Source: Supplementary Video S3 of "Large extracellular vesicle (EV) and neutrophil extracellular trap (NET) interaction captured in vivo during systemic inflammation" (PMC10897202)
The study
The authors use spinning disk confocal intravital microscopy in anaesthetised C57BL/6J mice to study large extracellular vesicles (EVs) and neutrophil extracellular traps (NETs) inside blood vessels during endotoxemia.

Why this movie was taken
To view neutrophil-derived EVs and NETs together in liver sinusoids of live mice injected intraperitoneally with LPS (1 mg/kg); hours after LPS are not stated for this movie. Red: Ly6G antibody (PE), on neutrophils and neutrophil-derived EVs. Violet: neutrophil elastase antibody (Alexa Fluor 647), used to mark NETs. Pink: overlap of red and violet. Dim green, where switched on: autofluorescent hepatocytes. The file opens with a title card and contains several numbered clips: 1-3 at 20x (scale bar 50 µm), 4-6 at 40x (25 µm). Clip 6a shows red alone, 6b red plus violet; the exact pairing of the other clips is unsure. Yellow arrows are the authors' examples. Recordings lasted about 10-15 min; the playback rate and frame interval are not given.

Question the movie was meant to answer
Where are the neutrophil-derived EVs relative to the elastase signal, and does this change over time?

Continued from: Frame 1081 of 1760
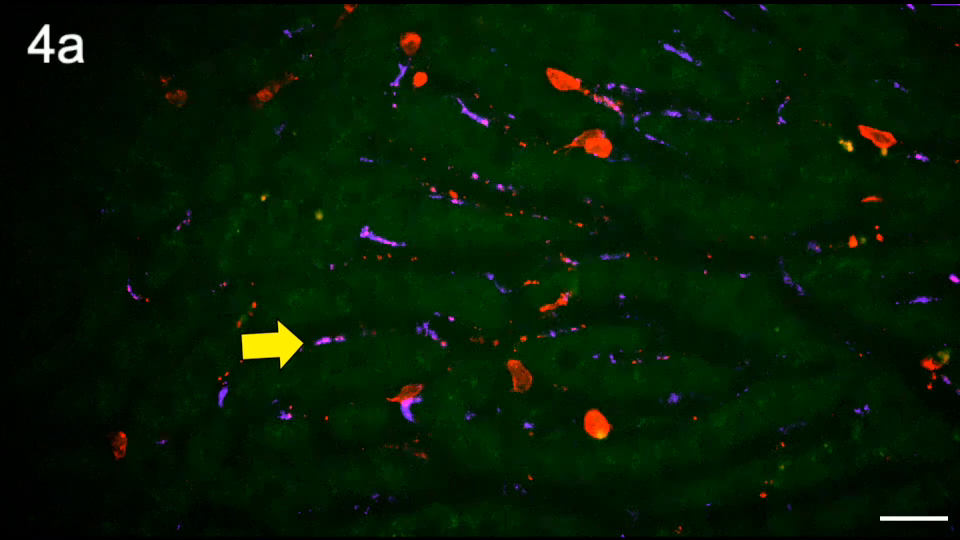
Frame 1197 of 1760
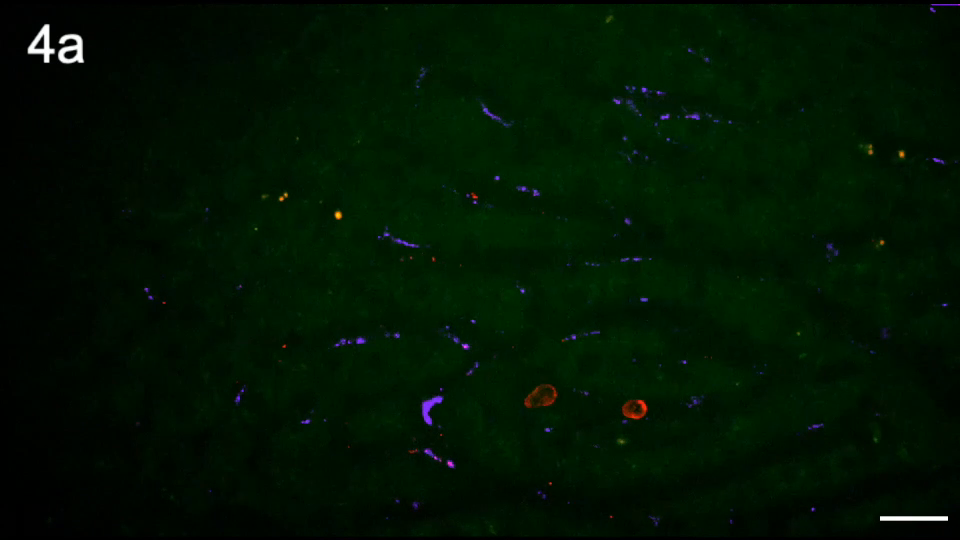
Neutrophils turn over in these sinusoids while elastase strands stay anchored. The cell touching the thick lower crescent disappears early and leaves the elastase bare. New, brightly labelled neutrophils appear, some lodge, and those that stay fade in place from apparently filled bodies to rims, as expected of surface Ly6G. That arrivals outshine residents and then dim too favours bleaching or antibody loss.

Focus also matters. Ly6G overlap on several strands drops early and then returns at the same sites, while autofluorescent granules appear and disappear in the opposite sense. This reversal looks like a depth change, so a single loss of overlap cannot show that an EV detached.

The double-positive material I linked to a possible uropod stays, arrowed, after its neighbouring neutrophil fades from view. It is therefore probably membrane fragments or EVs held on elastase, though shedding remains unseen. By the end most beads are undetectable; a few specks persist, some on elastase and others beside it.

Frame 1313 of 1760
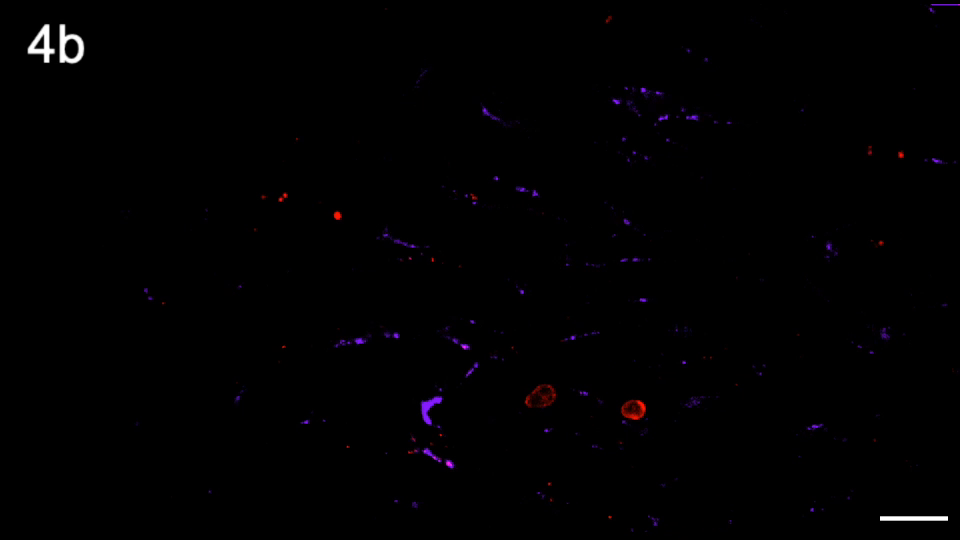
Clip 4b replays the 4a recording without autofluorescence, so its returning neutrophils are not fresh recruitment. It shows more clearly that elastase beside a neutrophil need not come from that cell. A brightly labelled neutrophil appears near an elastase speck that was already there, crawls roughly 15-20 µm past it, then fades to a rim and disappears from view. The speck remains, with no clear Ly6G gained. Another neutrophil stays lodged below and also fades from filled to rim.

The arrowed strand becomes strongly double-positive just as the bright neutrophils appear, then mostly elastase as they dim. The tissue shifts sideways and the elastase crescent shrinks at the same moment, so a depth change is likelier than EVs being captured and released. A few double-positive fragments, including those by the crescent, persist to the end, as expected of EVs held there.

Several round spots that look Ly6G-positive here also emitted in the autofluorescence channel late in 4a; they are probably pigment granules, not EVs.

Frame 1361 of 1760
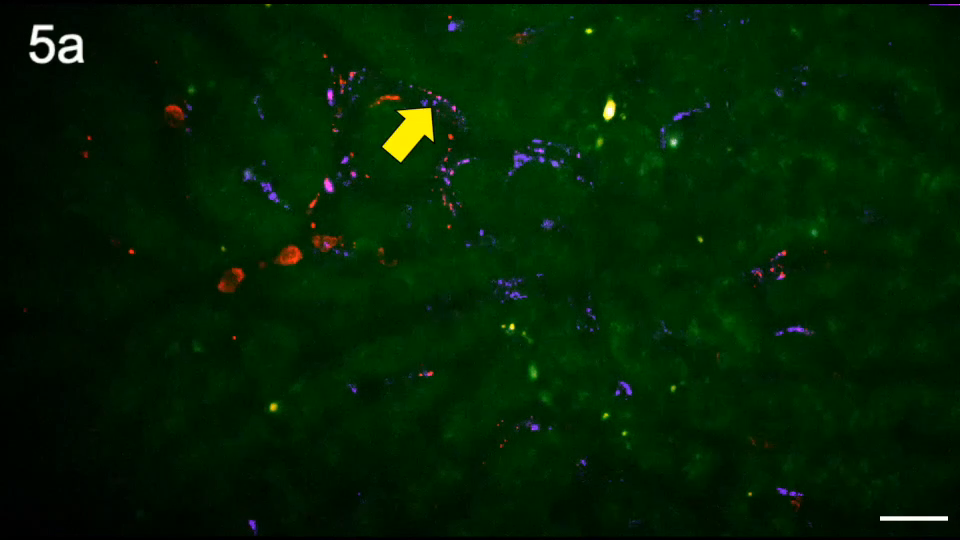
Neutrophils come and go in this new field while beads of Ly6G hold their places on elastase, the best evidence so far that EVs can be retained. Along a curved sinusoid, regularly spaced double-positive beads, much smaller than cells, keep their arrangement as a bright neutrophil appears near one end of the curve and is soon gone. They remain distinct after many whole neutrophils fade or disappear. The spacing suggests EVs or membrane fragments attached along the vessel wall, although lining cells that bound both labels could look similar.

Retention still varies: the first arrowed cluster keeps its elastase but loses much of its Ly6G overlap. The adjoining branch does the opposite early on, gaining both beads and elastase; deposition is possible, but both appearing together also fits a small depth change.

Late on, three neutrophils sit in a row near the curve, brighter than those remaining elsewhere, so dimming is not uniform. No shedding is seen.

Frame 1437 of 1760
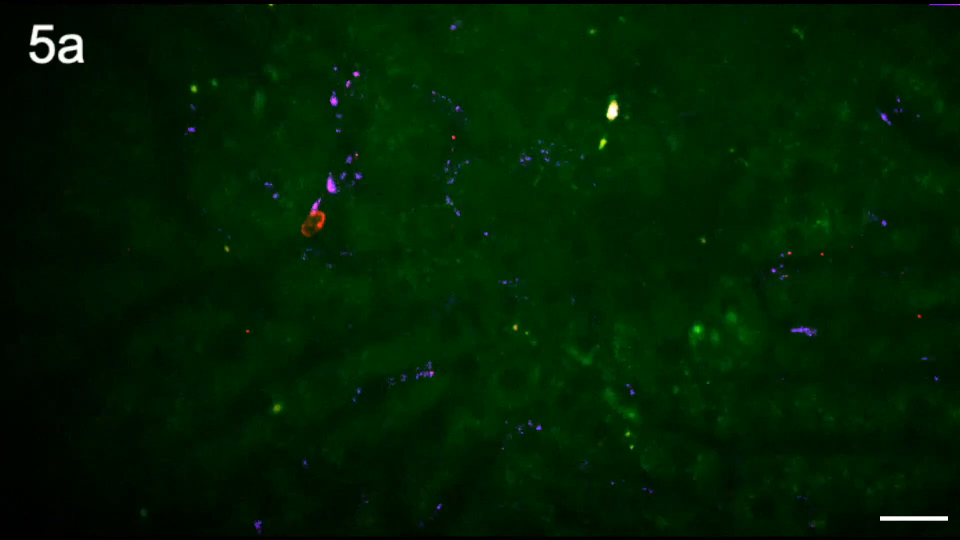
Neutrophils move through the sinusoid past fixed elastase-bearing material without carrying it off. One of the row's cells moves roughly 20 µm up to the larger dense double-positive spot, stretches against it, passes to its far side and disappears from view. A brighter neutrophil then enters from the opposite direction, lodges rounded at the end of a short strand roughly 20 µm from the spot, and fades from filled to rim; it is a new arrival and not the first cell returning. The spots and strand keep both place and overlap, so they are anchored and not attached to either cell. At several micrometres across, the larger ones are more likely EV clusters or cell remnants than single EVs.

The beaded curve I called the best evidence for retention now weakens: its beads hold position but become mostly elastase, while the dense spots stay double-positive. EVs may have detached, yet bleaching would also hide the small beads first.

The short strand gains elastase overlap early on, but deposits elsewhere shrink at the same moment and one partly returns. A depth change is therefore likelier than fresh NET release.

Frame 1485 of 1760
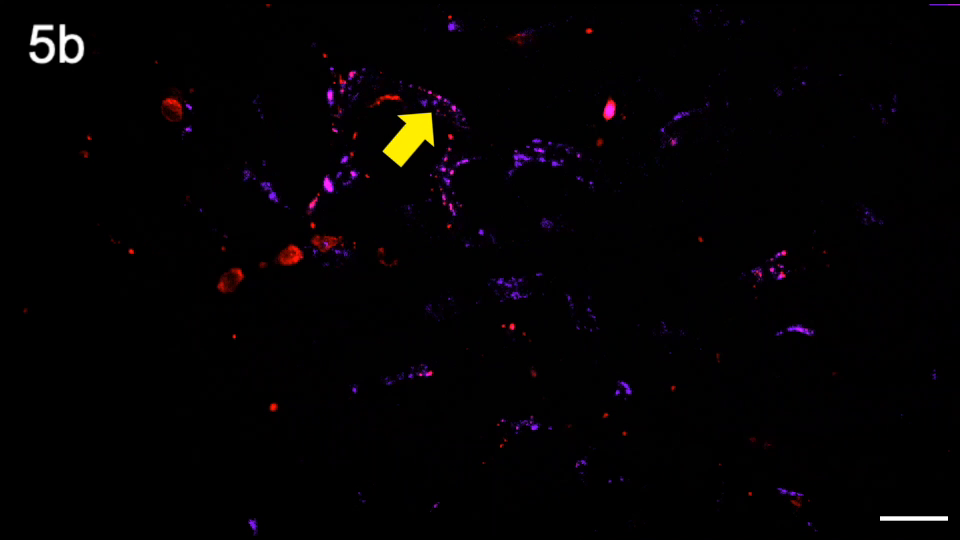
The same elastase-lined sinusoids reappear in clip 5b, a replay of 5a, so the returned neutrophils and Ly6G beads are its early state. Beads along the curve keep their spacing as neutrophils come and go, consistent with EVs or membrane fragments held along the wall. Retention differs by site: the first arrowed cluster holds its elastase but loses much of its Ly6G overlap, while the curve and branch stay largely double-positive.

A bright neutrophil briefly covers the lower branch, where beads and elastase look denser once it has gone. It could have left membrane behind, but faint beads were already there and a double-positive spot well away from it brightens at the same time, so a depth change is likelier. A lodged neutrophil nearby fades, leaving faint elastase.

The fixed, compact oval body that looks double-positive here also emitted strongly in 5a's autofluorescence channel, as did several isolated specks; they are probably pigment or debris. The beads showed no such emission, supporting real Ly6G label.

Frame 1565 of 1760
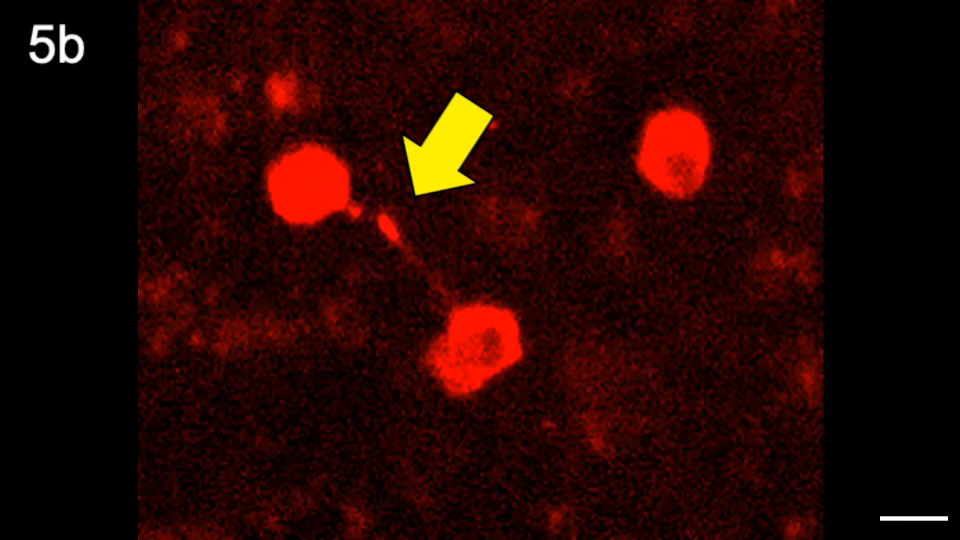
Neutrophils pass through the sinusoids and leave the elastase-lined wall in place, as in 5a. The row of neutrophils breaks up: one cell crawls to the dense double-positive spot, stretches against it and vanishes from view. A brighter cell then comes in from the other side, where the row had been, lodges rounded at the end of the short strand and fades to a rim. The spot and strand stay double-positive throughout these two contacts, while the curve's beads hold position but lose Ly6G. Distant elastase dims and partly recovers meanwhile, so focus still contributes.

A new Ly6G-only field, probably the start of clip 6a despite its lingering 5b label, shows something more direct. A thin Ly6G-positive thread from one neutrophil leads to an elongated bead, separated by a narrow gap from a small bud on its neighbour. This looks like a membrane tether or uropod tail breaking into fragments, a plausible source of large EVs. One view cannot show which cell made it or whether the bead is free, and a NET strand carrying EVs remains possible without elastase shown.

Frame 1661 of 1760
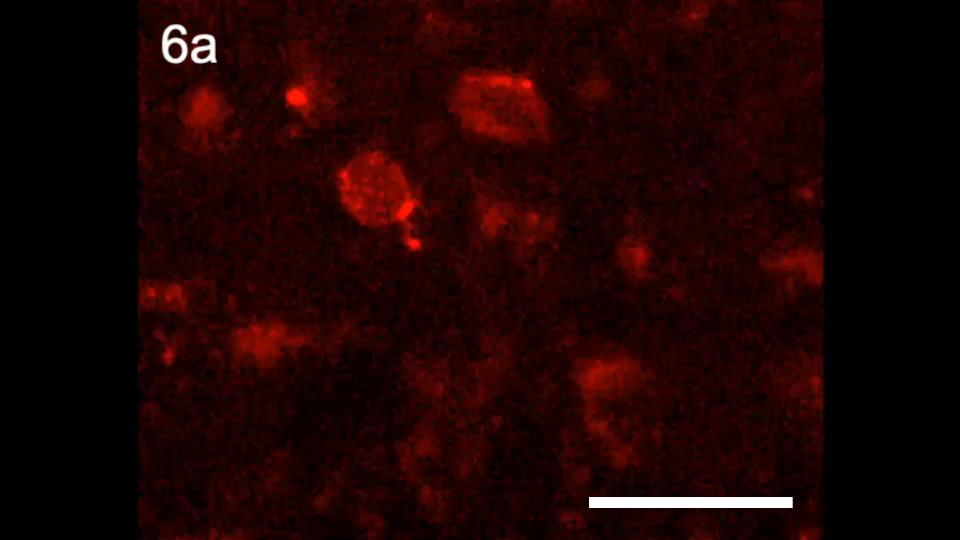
Two neutrophils act differently on the membrane bead lying between them. The lower cell's Ly6G-positive thread, which reached the bead at first, soon ends short of it and shortens toward the cell, which elongates and then fades from view. The bead stays behind, so it has separated visibly from that tail, as when a uropod or tether breaks.

The bead is not set free, however. The other neutrophil crawls about 6 µm toward it, allowing for tissue drift, and about a third of the way through the clip its bud meets the bead. From then on a thin Ly6G-positive stalk usually joins them, and the roughly 2-µm bead travels about 4 µm with this cell, keeping close to its edge. It is therefore probably a knob on this neutrophil's own protrusion, or a fragment that has stuck to the cell; a contact too small to resolve could look the same. Either cell could be its source. A third neutrophil crawls about 20 µm without shedding anything visible.

Cells dim to rims while the bead persists, so bleaching alone need not remove small objects first. Elastase is not shown here, so NET attachment remains untested.

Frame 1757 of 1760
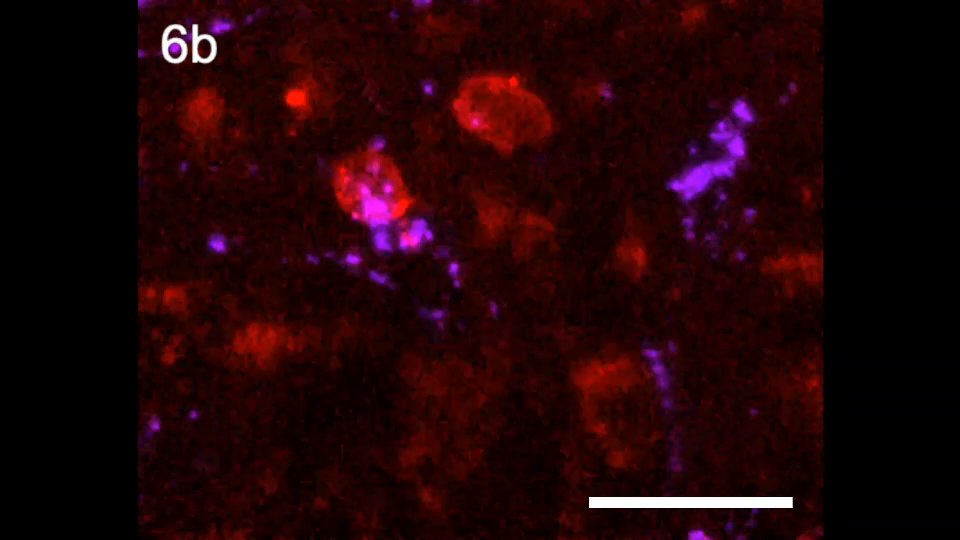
Adding elastase to this replay of 6a shows that the bead between the two neutrophils overlaps an elastase-bearing patch but is not fixed to it. The patch keeps its place in the tissue, whereas the bead, joined to the upper neutrophil by its Ly6G stalk, moves from one part of the patch to another as that cell advances. Overlap at a single moment would have looked like entrapment here. The lower cell's Ly6G thread runs among a trail of elastase specks, so its tail may have adhered there before retracting; the specks later thin out as the cell fades, but other elastase strands dim too.

The upper neutrophil crawls onto the same patch, and elastase puncta end up within its outline. It could be overlying the deposit, binding it or taking it up.

The third neutrophil starts against a large elastase mass and crawls about 20 µm away. The mass stays behind, almost without Ly6G, so contact with a neutrophil does not always leave detectable EVs.

Overall, elastase is the steadier component and holds some Ly6G fragments, not all. Without a DNA stain, calling the scaffold a NET remains an inference.

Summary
In these endotoxemic livers, neutrophils lodge in or crawl through sinusoids where elastase-bearing material is already fixed, probably to the vessel wall, NETs or Kupffer cells. The six fields are not one time course, and their b and c clips are largely replays. In clip 1 (frames 169-537), neutrophils pull away and leave elastase patches behind; some keep part of their Ly6G-positive core while others lose most of it. In clips 2 and 3 (about 537-1081), most neutrophils stay arrested and fade in place, one crawls about 20 µm, and elastase keeps its pattern while thinning too. In clip 4 (1081-1313), neutrophils appear, lodge or crawl past fixed elastase, and fade to rims. In clip 5 (1361-1565), Ly6G beads hold position along a curved sinusoid but gradually lose label, while dense double-positive spots outlast contact with passing neutrophils. In clip 6 (1565-1757), one neutrophil's thread withdraws from a roughly 2-µm bead, which becomes visibly joined to a second neutrophil and moves with it across an elastase patch. Some membrane fragments thus remain on anchored elastase as cells move on, but overlap alone does not identify them.

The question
Partly answered. Small Ly6G-positive fragments, probably EVs, lie on or beside elastase strands and patches, often away from whole neutrophils, but many carry little elastase and some elastase masses carry almost no Ly6G (frames 485, 917, 1361, 1757). Over time elastase is the steadier signal: some fragments hold their place on it as cells move (289-537, 1361-1565), while elsewhere overlap fades. Loss of both labels together, bleaching and depth shifts, clearest at 629-833 and 997-1313, prevent reading that fading as EV release. A few persistent apparent EVs also emit in the autofluorescence channel and are probably pigment (485, 1081). Stable position supports retention at some sites, but without a DNA stain, entrapment specifically in NETs is not shown: in liver infected with S. aureus, elastase stayed on sinusoid walls after DNase had removed the DNA [PMC4389265].

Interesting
1. A neutrophil's Ly6G thread shortens away from a bead that then moves about 4 µm with a second neutrophil across an elastase patch (1565-1757). The first cell's tail may have broken, with the bead passed to or always belonging to the second. Separation from the thread is fairly convincing; release as a free EV is not shown. Two-colour membrane-reporter neutrophils imaged in fast z-stacks, with and without DNase or integrin blockade, would test this.

2. Beads are regularly spaced along one curved sinusoid (1361). They could be a broken membrane trail or label bound by lining cells. Confidence is low to moderate. Endothelial and Kupffer markers, isotype controls and electron microscopy of the same site could distinguish these.

3. Some elastase masses carry almost no Ly6G (917, 1757), while another patch's puncta end up within a neutrophil's outline (1757). Kupffer cells may store elastase, and neutrophils may bind or engulf deposits. The pattern is clear, the mechanism a guess. F4/80 and DNA labels, Kupffer cell depletion and z-stacks would test it.

